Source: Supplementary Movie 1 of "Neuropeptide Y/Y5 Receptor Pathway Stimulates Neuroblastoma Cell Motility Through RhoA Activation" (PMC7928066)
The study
The authors study NPY and its receptors in cell migration, using neuroblastoma cells and CHO-K1 hamster cells stably transfected with single NPY receptors fused to EGFP. They use scratch wound, Transwell and chemotaxis assays, and stain fixed cells for receptor and actin.

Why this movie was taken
To follow the Y5 receptor in live moving cells, alongside the fixed-cell staining. CHO-K1 cells expressing Y5R-EGFP were grown to a confluent monolayer, scratched, and filmed by time-lapse in an IncuCyte ZOOM system. Green is EGFP fused to Y5R, so it reports the receptor; there is no other marker. Single panel: cell sheets at top and bottom, the scratch between them. The printed clock, partly covered by other text, appears to run from day 0, 0:00 to day 1, 0:00. Field 0.61 x 1.40 mm; scale bar 100 (unit not printed, presumably µm). Serum level and any added NPY are not stated for this movie.

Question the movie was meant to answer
How do the cells behave around the wound over time, and where in the cells is the receptor signal as they do so?

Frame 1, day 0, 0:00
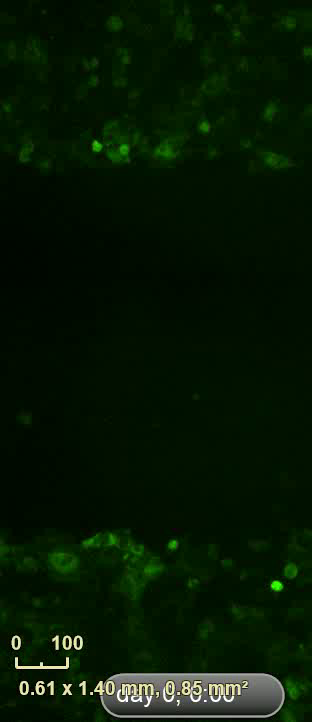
The system is a sheet of CHO-K1 cells, motile hamster ovary cells, that carry the NPY receptor Y5 fused to EGFP. Y5R is a seven-transmembrane receptor known to couple to Gi/o proteins. In other work with Y5R-EGFP CHO-K1 cells it overlapped a plasma-membrane marker, NPY activated RhoA through it, and many cells were hypertrophic with enlarged or multiple nuclei [PMC9051212]. The EGFP signal shows where receptor is, not whether it is active. Scratching removes the neighbours that held marginal cells in place. In such sheets, freed cells usually polarise through Rac-driven actin protrusion, adhere in front and contract behind. The experiment asks how these cells enter the space and whether Y5R gathers at particular parts of them as they do.

At time zero, the wound is fresh: two fairly straight margins face each other across roughly 0.7 mm, and no marginal cell has clearly extended. The substrate between is nearly cell-free, but one small, dim body, probably a cell the scratch left behind, sits alone about 0.23 mm ahead of the lower margin. Receptor level varies greatly between cells, and several of the brighter ones lie along the margins. One larger cell near the lower edge has a ring of signal around a darker centre, probably membrane or cytoplasmic receptor around the nucleus. The small, round, intense cells are probably rounded up by scratch damage, though mitosis is possible. No front-directed receptor enrichment can be resolved yet.

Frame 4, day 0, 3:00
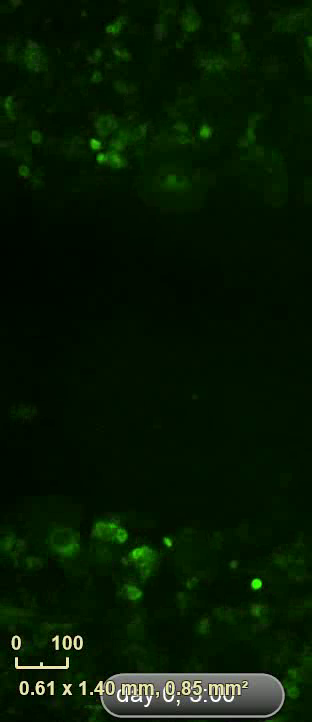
The marginal cells have begun to crawl into the wound, each at its own pace. From the upper margin, one receptor-bearing cell has moved its brighter centre about 60 µm into the gap, roughly 20 µm/h, with a broad faint skirt around it; another faint, broad cell has spread forward beside it. Opposite, the ring-marked cell has advanced about 40 µm. The skirts are probably thin lamellae, pushed out by actin and anchored by new adhesions. Y5R looks strongest around the cell centre, not at the leading edge, which fits receptor in perinuclear vesicles, but a thin lamella would look dimmer anyway.

Just behind the lower front, a lacy patch of expressing cells has separated into compact, brighter cells, probably as they contract or round up, which concentrates receptor signal without needing new synthesis. The brightest round cell stays round for three hours while drifting along the margin, making mitosis unlikely; it is probably damaged or poorly attached.

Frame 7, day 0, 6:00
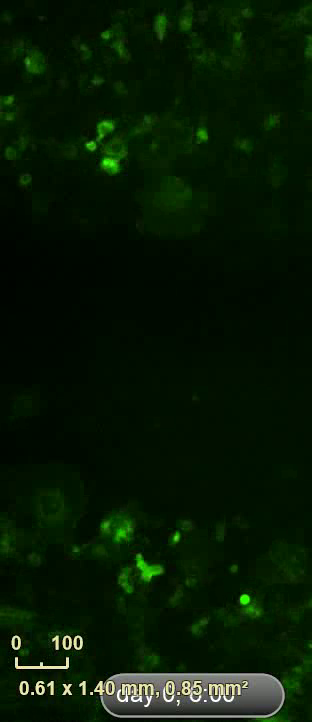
The two leading cells keep crawling inward, but their bodies and lamellae advance differently. The ring-marked lower cell moves its perinuclear receptor ring about 70 µm in three hours, slightly over 20 µm/h, behind a broad, dim skirt. The upper leader's centre moves only about 25 µm while its skirt reaches roughly twice as far, as if protrusion were outpacing traction on the cell body. Its compact central Y5R spot has become a diffuse disc, probably as the cell flattens or vesicles disperse. Neither leader shows a bright receptor rim in front.

Just behind the lower front, a bright cell rounds up by 4:00, is still round at 5:00, and by 6:00 has thrown out two or three thick arms. This could be mitotic rounding, but two daughters cannot be told apart; transient detachment and re-spreading also fits. Its brightening probably reflects thickness more than new receptor. The persistently round cell drifts about 35 µm, partly away from the wound, which strengthens the case for poor attachment.

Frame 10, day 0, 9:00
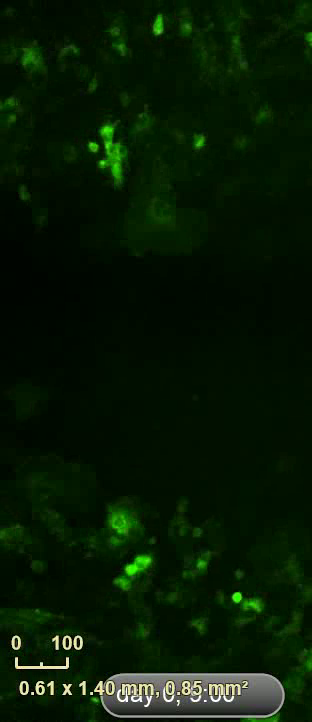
The two leaders now behave differently: the upper cell keeps crawling, while the lower one rounds up and re-spreads. By 7:00 the lower leader has pulled its lamella into a compact, bright body trailing a thin strand, probably a retraction fibre. Its peak Y5R signal triples within that hour while the total around it rises only about one and a half times, so gathering into a thicker body explains most of the brightening. By 8:00 two unlike bodies lie there, a ragged one holding a bright spot and a smooth, dim disc; by 9:00 they have merged into one broad, dim territory with little net advance. This could be adhesion failure or mitosis. In other cells both leave retraction fibres [PMC10165398], and a division should yield two bodies, but here the second could be an overlapping neighbour.

The upper leader's centre advances about 30 µm and its front about 35 µm, so the body is keeping pace better. It fans out in front and narrows behind, a polarised crawling shape, and its perinuclear Y5R ring is visible again without a bright leading rim at 9:00. Behind it, a bright cluster draws into a column pointing wound-ward.

The armed cell retracts its arms by 7:00, and two touching bodies lie there from 8:00. That revives division as an explanation, though a neighbour moving in would look alike.

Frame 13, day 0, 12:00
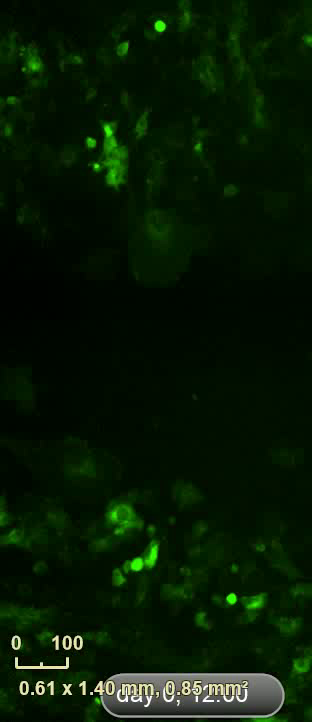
The marginal cells keep crawling, and the upper leader now shows the clearest protrusion cycle. Its front gains about 60 µm, mostly by 11:00, when it narrows to a blunt tip, then nearly stalls and broadens by 12:00 as the side lamellae draw in. The cell body follows by only about 30 µm, so protrusion again leads traction. The absence of a receptor rim needs qualifying: a brighter arc edges this front at 10:00 and 11:00, then is gone by 12:00 as the front stalls. This could be Y5R delivered to the leading membrane, or simply a folded ruffle stacking membrane; the movie cannot separate them.

The broad, dim lower leader is spread again, advancing about 35 µm while moving sideways. At 10:00 two faint centres share its skirt; from 11:00 they draw into one perinuclear patch. One cell gathering its vesicles, daughters that never separated, or an overlapping neighbour would all look like this.

Of the two touching bodies, one stays round while the other elongates wound-ward, which slightly weakens division, since daughters usually re-spread together. Deep in the upper sheet, a spindle-shaped cell shortens into a bright sphere by 12:00, in mitosis or detachment. The persistently round cell remains round, too long for mitosis. The stranded cell ahead of the lower margin has spread into a broad, dim sheet.

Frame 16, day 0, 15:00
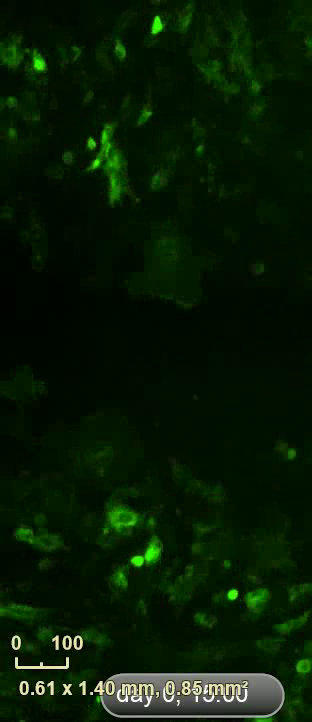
The clearest event this interval is a probable division out in the wound. The cell stranded ahead of the lower margin since the scratch, until now broad and dim, becomes two compact, bright, touching bodies at 13:00, then spreads dim and ragged again by 14:00. Rounding, splitting and re-spreading this fast fit cytokinesis, and gathering into thick bodies can account for most of the brightening, although the spread daughters cannot be told apart. Its progeny did not crawl from a margin, so cells already in the gap and their division may help fill it alongside migration. By 15:00 another dim cell, at the far end of the lower margin, also becomes a compact doublet, one half much brighter.

The upper leader's front gains about 40 µm and its body roughly as much, so traction now matches protrusion. Its leading edge carries no Y5R line at 13:00, then flattens and shows a thin one at 14:00 and 15:00. The line therefore comes and goes within hours, as either ruffling or local membrane delivery could. The lower leader pushes its lamella about 45 µm forward, while its body follows more slowly and drifts sideways.

The deep sphere elongates from 14:00 as one body, which weakens mitosis. Of the touching pair, one cell remains round, further weakening division there.

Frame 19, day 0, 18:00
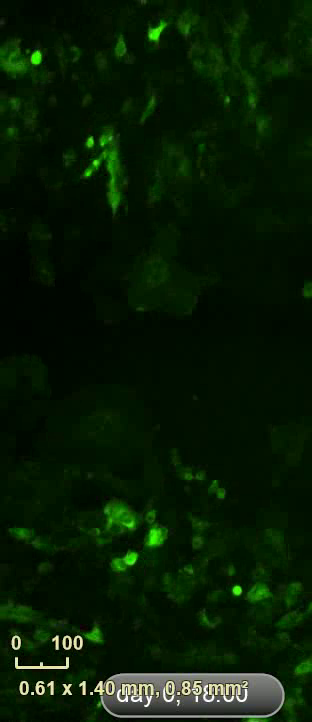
Division now appears more convincingly among cells ahead of the lower margin. Dim, elongated cells there give way to two round bodies by 17:00, and an hour later two pairs of small, touching bodies lie nearby. One pair sits almost where a sphere was, as expected for cytokinesis; the other's parent is less certain. Farther along the margin, the compact doublet re-spreads into a broad, dim cell by 16:00. Proliferation therefore probably accompanies migration here, with rounding alone probably enough to brighten Y5R.

The upper leader reverses its earlier imbalance: its perinuclear ring advances about 40 µm, fastest before 16:00, while its front gains only about 15 µm, probably as rear contraction brings the body up behind a stalled lamella. Its Y5R edge line shortens to one or two patches, which stay bright: at the blunt tip at 16:00, then at a corner of the front by 18:00. The enrichment, whether delivered receptor or folded membrane, is local and shifting rather than a stable leading band. The lower leader's body catches up too, moving about 65 µm straight wound-ward.

The round member of the touching pair now abuts a different neighbour, further weakening sisterhood.

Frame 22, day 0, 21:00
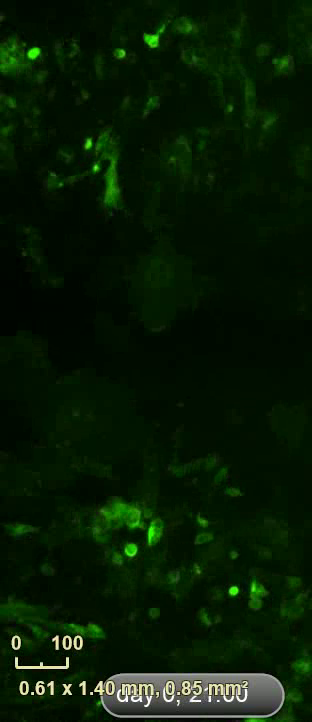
The probable daughters ahead of the lower margin are re-spreading, which strengthens division there. The small round bodies seen at 18:00 elongate by 19:00, and one pair draws apart from about 25 to roughly 40 µm, as sisters do when they regain adhesion and begin crawling. Just behind them, a different pair of dim cells lies one behind the other, and the member nearer the wound begins to contract and brighten by 21:00. Along the upper margin, a dim cell appears as a compact ring at 20:00, then as dim, stretched material by 21:00; this could be another fast mitosis, but daughters are unclear.

The upper leader's front gains about 35 µm while its centre barely moves and its flanks draw in, so protrusion again outruns traction. A Y5R edge line returns across its front at 19:00 and 20:00 and has almost gone by 21:00, probably renewed ruffling or local membrane delivery. The lower leader's perinuclear signal shifts about 55 µm sideways but only about 25 µm wound-ward, beneath a lamella that keeps widening.

Behind the upper front, a cell beside the column stretches a thin process about 90 µm sideways, so not all motility points wound-ward. The round member of the touching pair stays round, with Y5R ringing a darker centre, probably the nucleus, as its neighbour dims and separates.

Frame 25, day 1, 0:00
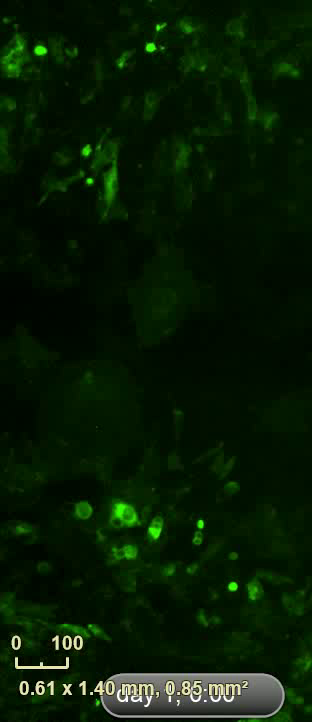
The upper leader ends the day with its body catching up to its front, while rounding and probable division continue behind. Its centre advances about 55 µm and its front only about 25 µm, so traction has overtaken protrusion again; its Y5R edge line is gone from 22:00, confirming that any front enrichment is transient. The lower leader's front gains about 25 µm within a very broad, thin lamella. Inside it, a small bright Y5R spot jumps up to 70 µm between hours and ends close behind the front, too erratic to mark the nucleus securely; it may be a vesicle cluster or overlying debris. The opposing fronts now nearly overlap in depth but lie side by side; closure cannot be judged, as weakly expressing cells may be invisible.

Beside the bright cluster, a large sphere with a Y5R rim appears within the last hour, probably a mitotic cell whose outcome is unseen. The separated daughters stay apart, still dim, one elongated and the other shortening again by 24:00. The pair just behind them diverges: its wound-side member shrinks to a small, intense body, probably dying or detaching, while the other rounds at 22:00 and becomes two touching rings by 24:00, a probable division, though fragmentation is possible. The long-rounded cell becomes two-lobed, probably by meeting its dim neighbour.

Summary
Scratching gave marginal CHO-K1 cells free substrate. Cells in such sheets generally respond by actin-driven protrusion, new adhesion and rear contraction, none of which is labelled here. At 0:00 the margins faced each other across about 0.7 mm, with one small cell stranded between them. By 3:00 individual cells were crawling out, led by one broad cell from each side. Over the day the upper leader's centre advanced about 290 µm. The lower leader's signal moved about 350 µm, if the cell that collapsed at 7:00 and re-spread by 9:00 is the same one and its wandering late spot marks its body. The upper cell advanced unevenly: lamellae ran ahead (6:00, 12:00, 21:00), then the body caught up (18:00, 24:00). Many bright cells stayed near the original margins, rounding, elongating or clustering. Compact doublets, from the stranded cell at 13:00 and from cells ahead of the lower margin at 15:00 and 18:00, suggest division alongside migration. By 24:00 the fronts nearly overlapped in depth, side by side, without demonstrated closure.

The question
The movie answers it partly. Cell behaviour is fairly clear: marginal cells enter the wound individually and discontinuously (0:00, 6:00, 12:00, 18:00, 24:00). Y5R location is less clear. In spread leaders, receptor signal is usually strongest around a probable nucleus (6:00, 18:00) and dim across the lamella; round cells often show a rim. A thin Y5R line edges the upper leader in episodes: at 10:00–11:00, absent at 12:00–13:00, back at 14:00–15:00, short patches at 16:00–18:00, a line again at 19:00–20:00, and gone from 22:00. This permits transient leading-edge receptor but does not prove it, because membrane folding or thickness could produce the same line. CHO-K1 cells make negligible NPY or NPY receptors of their own [PMC9051212], and no untransfected, NPY or antagonist condition is shown, so the movie cannot show that Y5R drives movement.

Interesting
First, the leaders are unusually large for CHO-K1, with lamellae well over 100 µm across. Y5R-EGFP CHO-K1 cells were found elsewhere to be hypertrophic, with enlarged or multiple nuclei and extra DNA, unlike cells carrying EGFP alone or other NPY receptors; overactive RhoA made cytokinesis fail [PMC9051212]. Polyploidy is therefore a likely cause here, though extreme flattening or overlapping dim neighbours remain possible. Nuclear and membrane labels would decide, with DNA content measured afterwards.

Second, the brightest cells mostly remain near the original margins while dim, broad cells advance. High Y5R might impair spreading, but compact cells also look brighter simply because they are thick, and the brightest are clipped by the display, so my confidence in an expression effect is low. Sorting cells by EGFP level, adding a volume marker and tracking them, with an EGFP-only control, would test it.

Third, do these divisions finish? One pair from 18:00 stays apart through 24:00, as completed division should. The stranded cell's daughters cannot be told apart after 14:00, and the lower leader rounds at 7:00, shows two bodies at 8:00 and becomes one territory again. Failed cytokinesis would fit both, but so would overlap; confidence is low. In these cells Y5R gathers at the cleavage furrow [PMC9051212], which hourly frames at this resolution cannot show. A histone reporter, a caspase dye and imaging every five minutes, with and without a Y5R antagonist, would separate division, its failure and cell death.

